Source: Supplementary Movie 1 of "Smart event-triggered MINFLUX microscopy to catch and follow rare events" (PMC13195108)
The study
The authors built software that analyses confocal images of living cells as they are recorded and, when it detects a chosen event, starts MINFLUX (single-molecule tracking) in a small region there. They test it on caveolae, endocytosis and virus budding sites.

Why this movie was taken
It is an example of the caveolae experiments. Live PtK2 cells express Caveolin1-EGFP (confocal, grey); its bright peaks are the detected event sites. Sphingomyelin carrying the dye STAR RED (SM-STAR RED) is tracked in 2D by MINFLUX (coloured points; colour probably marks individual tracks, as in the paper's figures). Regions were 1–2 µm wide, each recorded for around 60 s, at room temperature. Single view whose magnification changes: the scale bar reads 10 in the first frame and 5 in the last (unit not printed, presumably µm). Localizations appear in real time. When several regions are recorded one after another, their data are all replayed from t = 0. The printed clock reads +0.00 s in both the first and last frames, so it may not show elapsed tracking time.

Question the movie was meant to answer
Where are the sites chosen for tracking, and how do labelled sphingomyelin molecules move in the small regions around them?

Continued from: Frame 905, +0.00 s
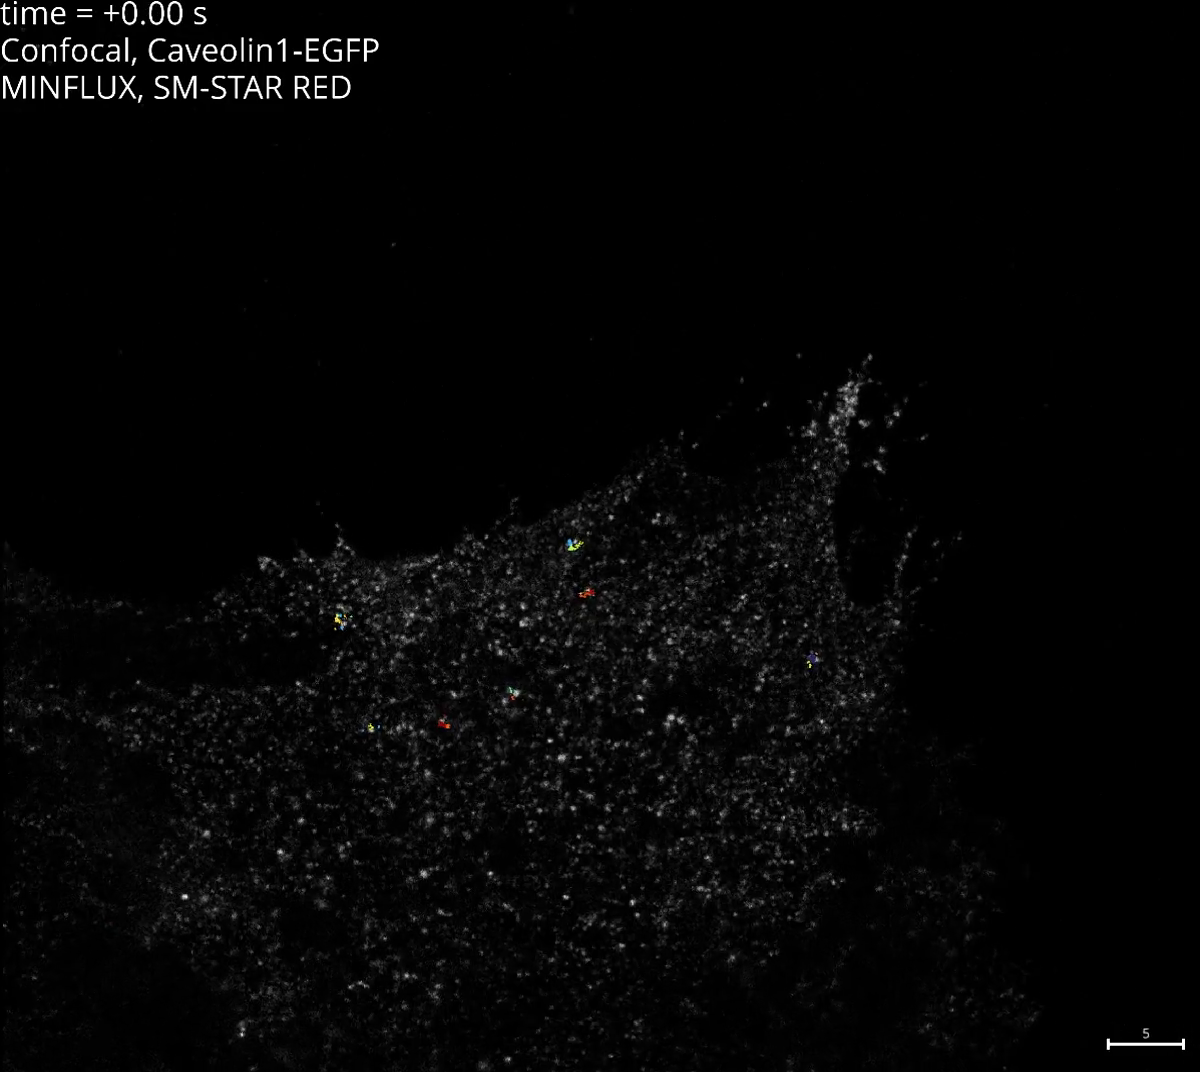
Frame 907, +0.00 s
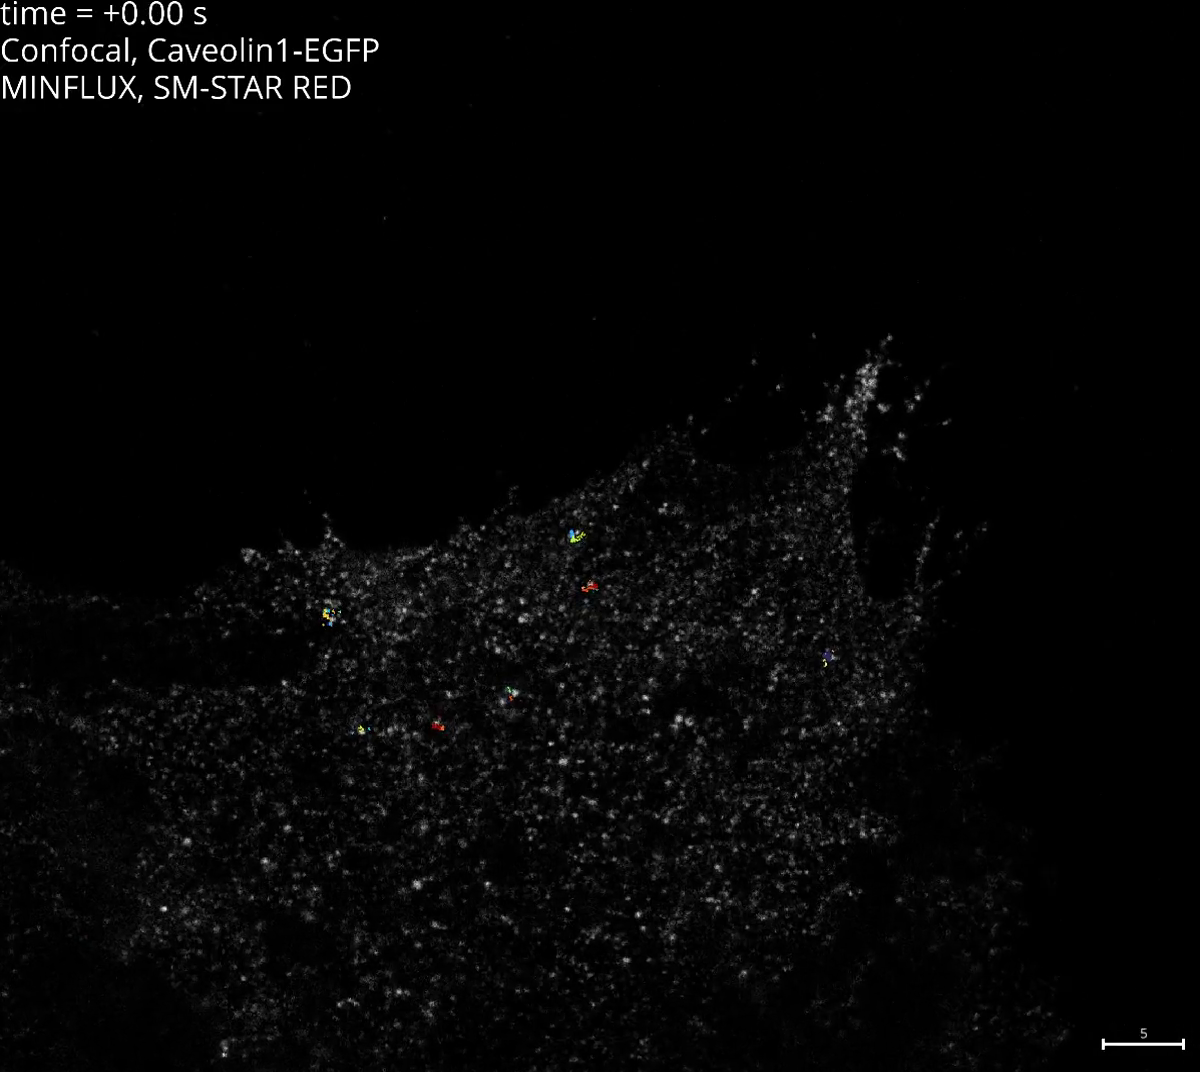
The cell undergoes no new biological change: the clock stays at 0 s while the view closes in slightly, and both the Caveolin1-EGFP pattern and the seven groups of SM-STAR RED localizations keep their arrangement. This says nothing about lipid speed or caveola mobility.

The site about 6 µm inside the free edge is the second one described, with the fifth about 3 µm from it toward the edge; the first is marked about 8 µm from the second, deeper in the cell. Even at the closest spacing, 1–2 µm regions should not overlap, so each samples separate membrane. Several groups contain more than one colour, probably different sphingomyelin tracks near the same caveolin site.

The seven marked sites all lie within about 12 µm of the free edge. Only the eighth, about 19 µm deep and still blank at 0 s, samples membrane beyond. Caveolin puncta continue past that too, including some of the brighter ones, without tracks. If those are clustered caveolae or lie over a different actin cortex, sphingomyelin could move differently there, and these sites cannot tell us.

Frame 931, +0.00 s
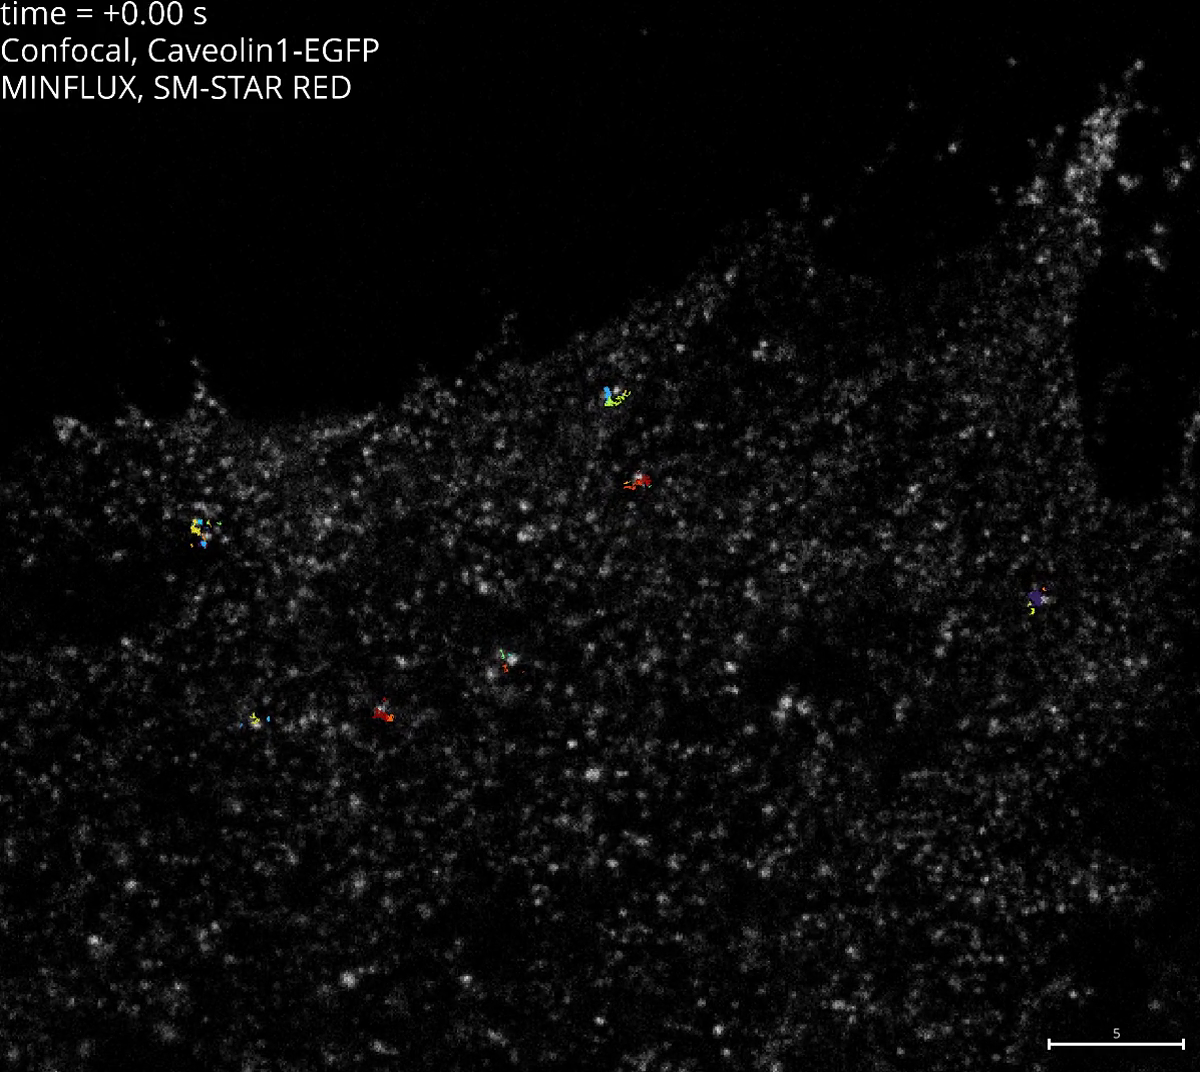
The cell undergoes no new biological change here: the clock stays at 0 s while the view closes in, and the Caveolin1-EGFP puncta and the seven marked groups of SM-STAR RED localizations keep their arrangement. As before, this says nothing about lipid speed or caveola mobility.

The closer view does show that the starting records differ between sites. At the seventh, toward the flank nearest the pointed corner, one probable sphingomyelin track forms a dense patch about 0.5 µm wide against a caveolin punctum, and a much tighter knot lies about 0.4 µm from the punctum's core. At the fifth, nearest the free edge, two tracks lie close together around a punctum, while other sites have only sparse, scattered points. The dense patch could reflect slower lipid near the caveolin assembly, but a longer recording of one molecule would look the same.

The probed puncta are not average ones: each is among roughly the brightest 3% in the cell, as expected when signal peaks choose the sites. A few brighter or larger assemblies still carry no tracks, so lipid behaviour at the largest probable caveola clusters remains untested.

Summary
Caveolin-1 and its partners shape small flask-like membrane pits, while sphingomyelin diffuses laterally, normally in the outer leaflet. This PtK2 cell spreads Caveolin1-EGFP puncta over its body, and SM-STAR RED tracks show lipid moving around eight of them. The caveolin pattern is probably a snapshot, so the movie says nothing about caveolae moving or forming.

Nine close views cover eight sites, with the fourth shown twice, and the clock restarts each time. At the first, tracks started beside a punctum at 0 s, overlapped it by 9 s and spanned about 1 µm. At the second a path crossed the core by 4 s, at the third one probed the lower core at 0 s, and at the fourth one covered the core by 25 s. Most paths wandered on. At the fifth and seventh, however, some tracks stayed within knots 50–90 nm wide in caveolin-poor membrane, and at the sixth three tangled in turn at the rim of a neighbouring punctum. Rewinds and changes of displayed site, not lipid loss, explain shrinking or vanishing tracks. The final replay marks seven sites at 0 s and all eight by 50 s.

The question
The movie answers this partly. It clearly shows where: eight regions about 1 µm wide, each centred near one of the cell's brighter caveolin puncta, spread over about 31 µm. Seven lie within about 12 µm of the free edge and one about 19 µm inside. The densest corner and a few still brighter assemblies carry no tracks.

How sphingomyelin moves is only qualitative. Close views show meandering paths over and around puncta, with no lasting capture on a bright core, and occasional tight holding mostly beside it. Diffusion rates, entry into a caveola and slowing caused by caveolae remain undetermined, because of confocal blur, a probably static caveolin image and few tracks per site.

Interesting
1. At the fifth and seventh sites, tracks form knots 50–90 nm wide about 0.3–0.4 µm from the core, and new tracks return to the same spot or within about 60 nm. I am confident of the knots, not of their cause: stuck dye, actin corrals, clathrin pits or unseen caveolae. Similar knots appear at least as common in the companion recording with DPPE-STAR RED, so they are probably not specific to sphingomyelin. Compare dwell times with immobilised dye, perturb actin and co-image clathrin.

2. At the sixth site, tracks tangle at 0, 12 and 48 s within about 50 nm of each other, on the rim of a neighbouring caveolin punctum. In HeLa cells a sphingomyelin analogue was sequestered in caveolae stabilised by EHD2 (PMC7239661), so holding there is plausible, but one spot in one cell is weak evidence. Many puncta, with EHD2 or caveolin removed, would test it.

3. Caveolin merges into a dense band at the pointed corner, with scattered puncta beyond it. Caveolae gather at the low-tension rear of some migrating cells (PMC6863396), so this could be a retracting rear or adhesion zone. The enrichment is clear; the interpretation is a guess. Time-lapse with adhesion and tension markers, plus tracking there, would test it.

